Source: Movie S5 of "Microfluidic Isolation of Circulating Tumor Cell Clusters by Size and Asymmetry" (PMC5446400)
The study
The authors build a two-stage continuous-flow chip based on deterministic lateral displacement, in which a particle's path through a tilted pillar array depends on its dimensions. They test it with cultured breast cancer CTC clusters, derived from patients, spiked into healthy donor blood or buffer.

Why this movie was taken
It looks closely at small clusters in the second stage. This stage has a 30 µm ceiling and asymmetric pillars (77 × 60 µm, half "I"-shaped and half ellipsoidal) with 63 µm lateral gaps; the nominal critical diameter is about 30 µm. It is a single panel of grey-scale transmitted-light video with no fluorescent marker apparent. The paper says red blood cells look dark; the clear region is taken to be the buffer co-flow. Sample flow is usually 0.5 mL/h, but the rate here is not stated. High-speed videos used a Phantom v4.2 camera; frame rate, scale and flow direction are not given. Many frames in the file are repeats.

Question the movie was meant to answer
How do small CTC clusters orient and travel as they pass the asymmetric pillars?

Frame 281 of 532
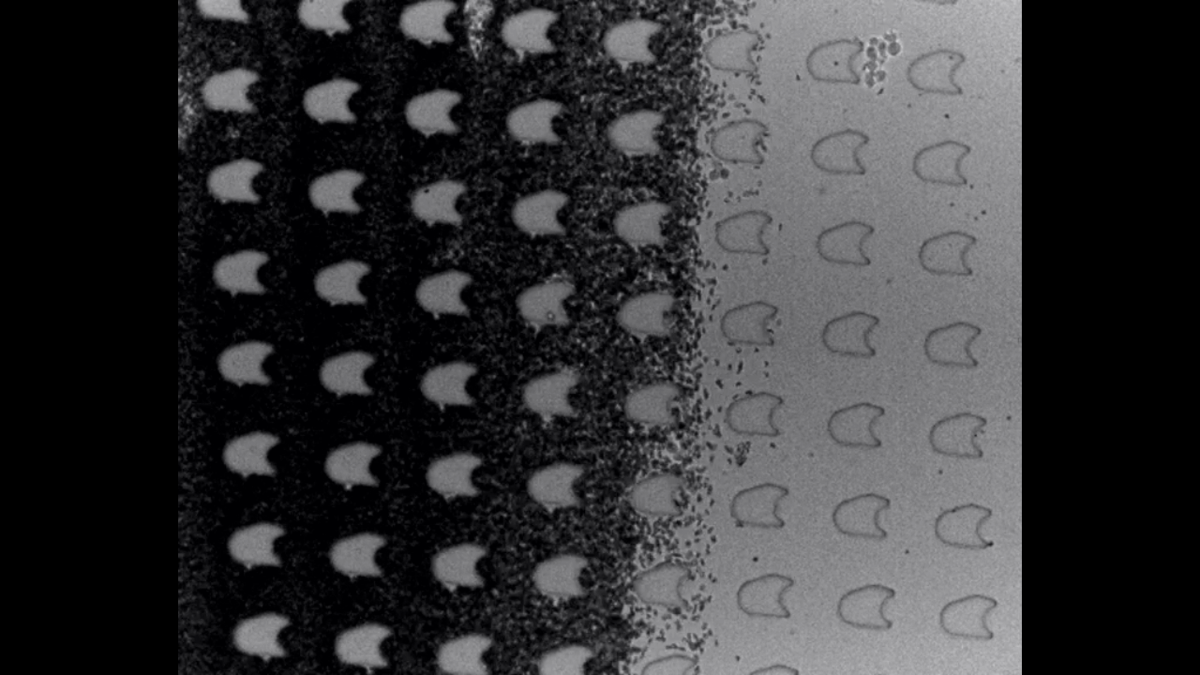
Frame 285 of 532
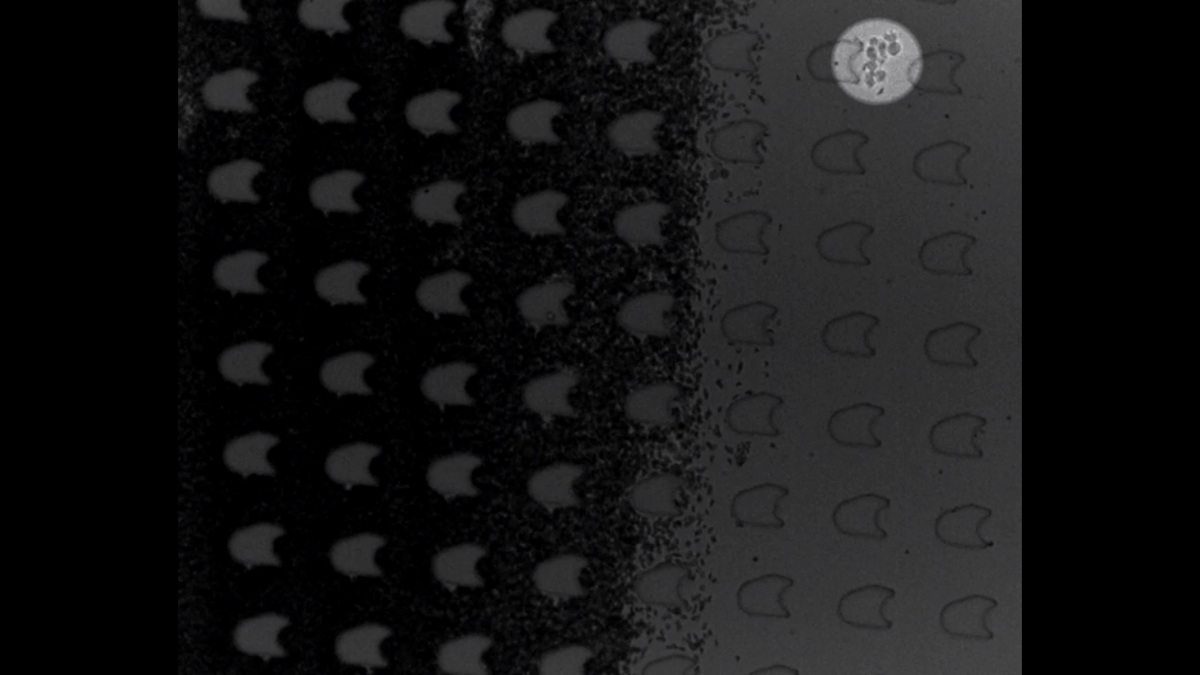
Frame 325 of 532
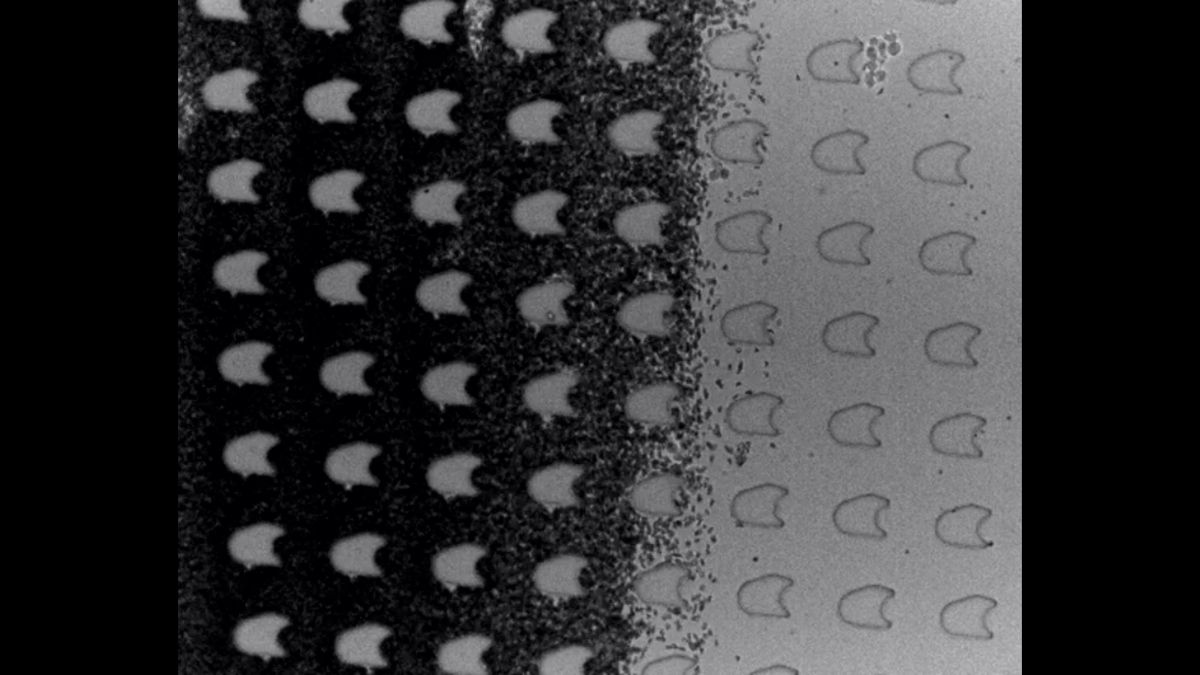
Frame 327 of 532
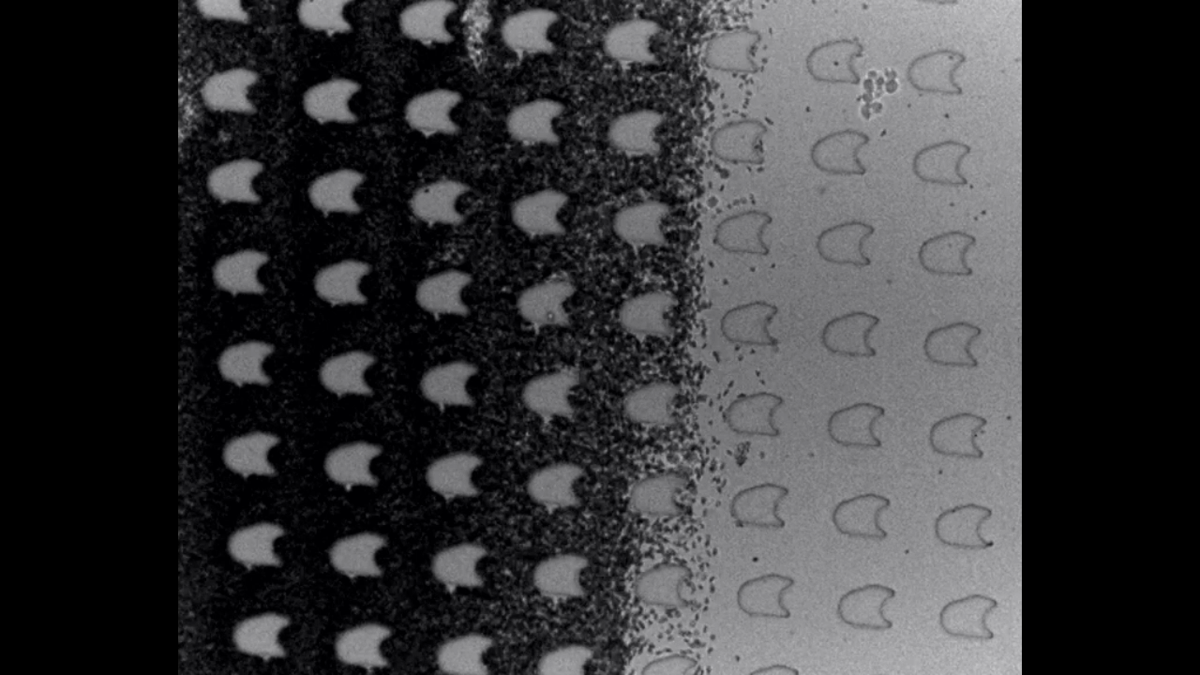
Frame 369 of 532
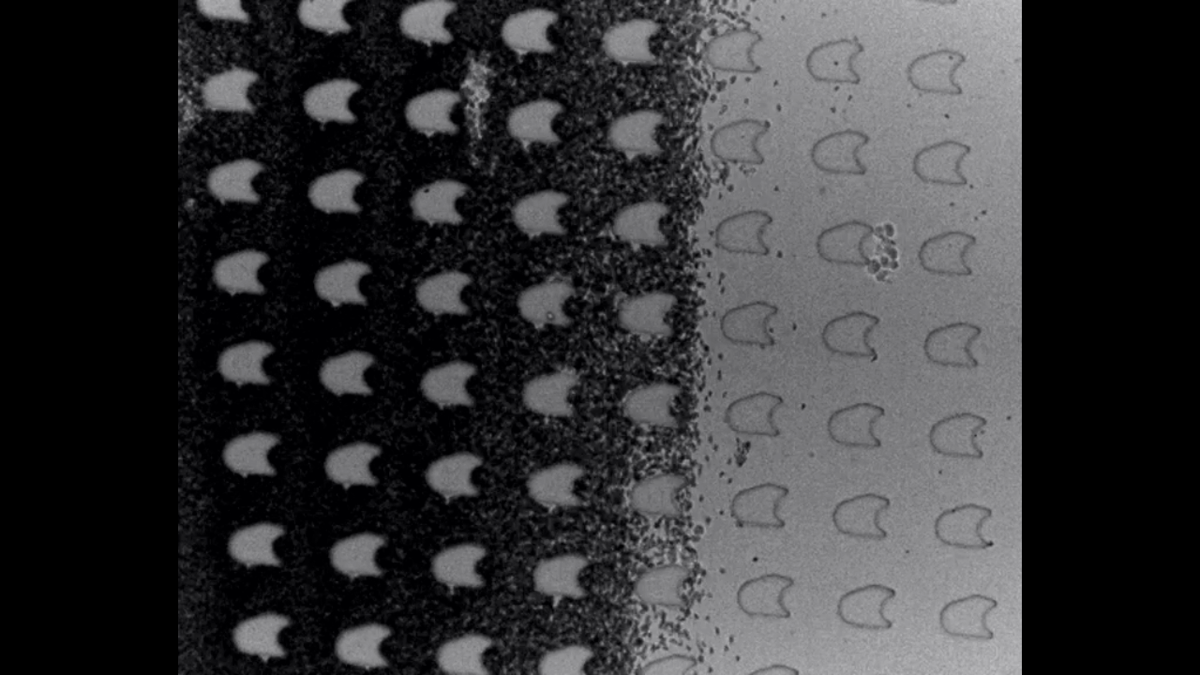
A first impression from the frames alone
A small pale body in the blood appears to cross to the wrong side of its pillar column, as if not bumped. Seen, faintly: a compact pale spot lies upstream of a first-column pillar (273-327). A similar spot is beside that pillar's non-notched side by 349-364, then advances about two and a half pillar spacings along that side by 453-455 with little sideways shift while the column tilts away. Judged against the pillars it is very roughly 15-20 µm. Established: bodies below the critical diameter zigzag across columns. Inference: if this is one object, it is a white cell, single tumor cell or very small cluster that the dense blood hides and that follows the waste path. The notes followed only bodies on the notched side, so this would be the movie's only visible failed displacement. Identity across the gap between 327 and 349 is uncertain.

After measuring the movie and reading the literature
Pale cell follows blood around a plugged gap
One pale, cell-sized body in the dense blood swings around a single pillar and back, but it moves as the red cells beside it do, because the gap on its own path has almost no flow; it appears to be carried by diverted blood.

This chip pushes bodies wider than about 30 µm sideways along tilted pillar columns; smaller ones stay with the fluid. The first reader saw a faint pale spot in dense blood that seemed to cross to the wrong side of its column. Three things cannot be tested here: what the cell is, where it exits, and what blocks the gap described below.

The spot is real and is one object: it was found in 56 of 56 distinct bright camera images from frame 165 to 532, including the suspected break at 327-349. Its apparent width is about 14-15 µm, as for a white cell or lone tumor cell.

The part the first reader missed changes the meaning. The body enters left of the first column, swings right over one pillar, passes down its notched side, swings back left beneath it, and then stays left. It changes no lane on balance.

The likely reason is beside that pillar. Of seven gaps on the left of the column, this one alone has almost no flow, 1 px per camera image against 12-18 px in the other six. Static pale material sits there, though its pattern correlation only just clears the control range (0.48-0.87 against -0.06 to 0.46). Red cells run right just above and hard left just below. The body's 34 steps match the red cells around it, measured at other times, with correlations of 0.97 and 0.95. On the 22 detour steps, local flow gives the right sideways direction in 20 of 20 clear steps with 1.6 px error. Flow at the same position beside six other pillars gives 8-14 of 20, with errors of 5.2-9.4 px. One of these, a column to the right, has a similar pattern (0.83) but too weak. That the body moves with diverted blood is measured; that stuck material causes the diversion is inferred.

Part of the first reading holds. After the detour the body runs nearly straight down while the column drifts right; two of two large clusters follow the column. Late on it is close to the image edge, so further leftward drift could be hidden. Not being bumped is expected at this size.

The paper draws single cells as undeflected and counts most in Waste. I found no mention of this body or the plug. The comparable movie, S6, shows no such detour (0 of 1). The nearest papers opened give the size rule and inlet clogging, not this case.

This is an ordinary single event. Its lesson is to check for blocked gaps before reading a sideways swing as sorting. A wider view with nuclear and CD45 labels would settle identity and fate.

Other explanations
1. Ordinary zigzag in an intact array (first reader). For: below the pillar it is not bumped, unlike 2 of 2 clusters; leftward flow under pillars occurs in open rows too, at about -2 to -4 px. Against: intact-row flow predicts the wrong size and, above the pillar, usually the wrong direction; it started on the left, so nothing was crossed on balance. As the cause of the swing: about 6%.
2. Two unrelated spots: continuous in 56 of 56 images. About 2%.
3. Fluctuating gap between red cells: same compact core throughout. About 1-2%.
4. A small tumor cluster failing to be displaced: no lobes resolved and only 14-15 µm, but red cells could mask its edge. About 7% for identity; motion explanation unchanged.
5. White cell versus lone tumor cell: cannot be told without labels.

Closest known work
Nearest: PMC5446400 (source, opened). Same: single cells stay undeflected, drawn and counted in bulk. Different: no cell followed inside the blood and no local plug. What is left as new is one tracked example whose sideways swing is set by a stopped gap.
PMC11946269 (opened at passages): I-shaped pillars; beads below critical size zigzag, larger are displaced. Same rule; no blood or plug in passages read.
PMC9960998 (opened at passages): blood in DLD with clogging at the inlet; no cell followed round a plug in passages read.
PMC12113680, PMC10892238, PMC6630740: openings only. Three searches, so absence is weak evidence.

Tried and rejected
Peak picking across the blood gave many unrelated detections, so I linked both ways from a clear image. Flow at the masked pillar (545,300) returned nothing and (440,200) returned nothing. The wide static-speckle map was uninformative: dark or saturated areas also score high. Automatic line fits for the bumped clusters were wrong (they locked on to red cells at the crop edge) and were redone by hand-cleaned lists. The S6 search (46 images) used a threshold near this body's own signal and would miss fainter bodies. A column-relative drift argument does not separate zigzag from plug: red cells in that lane also run nearly straight down.

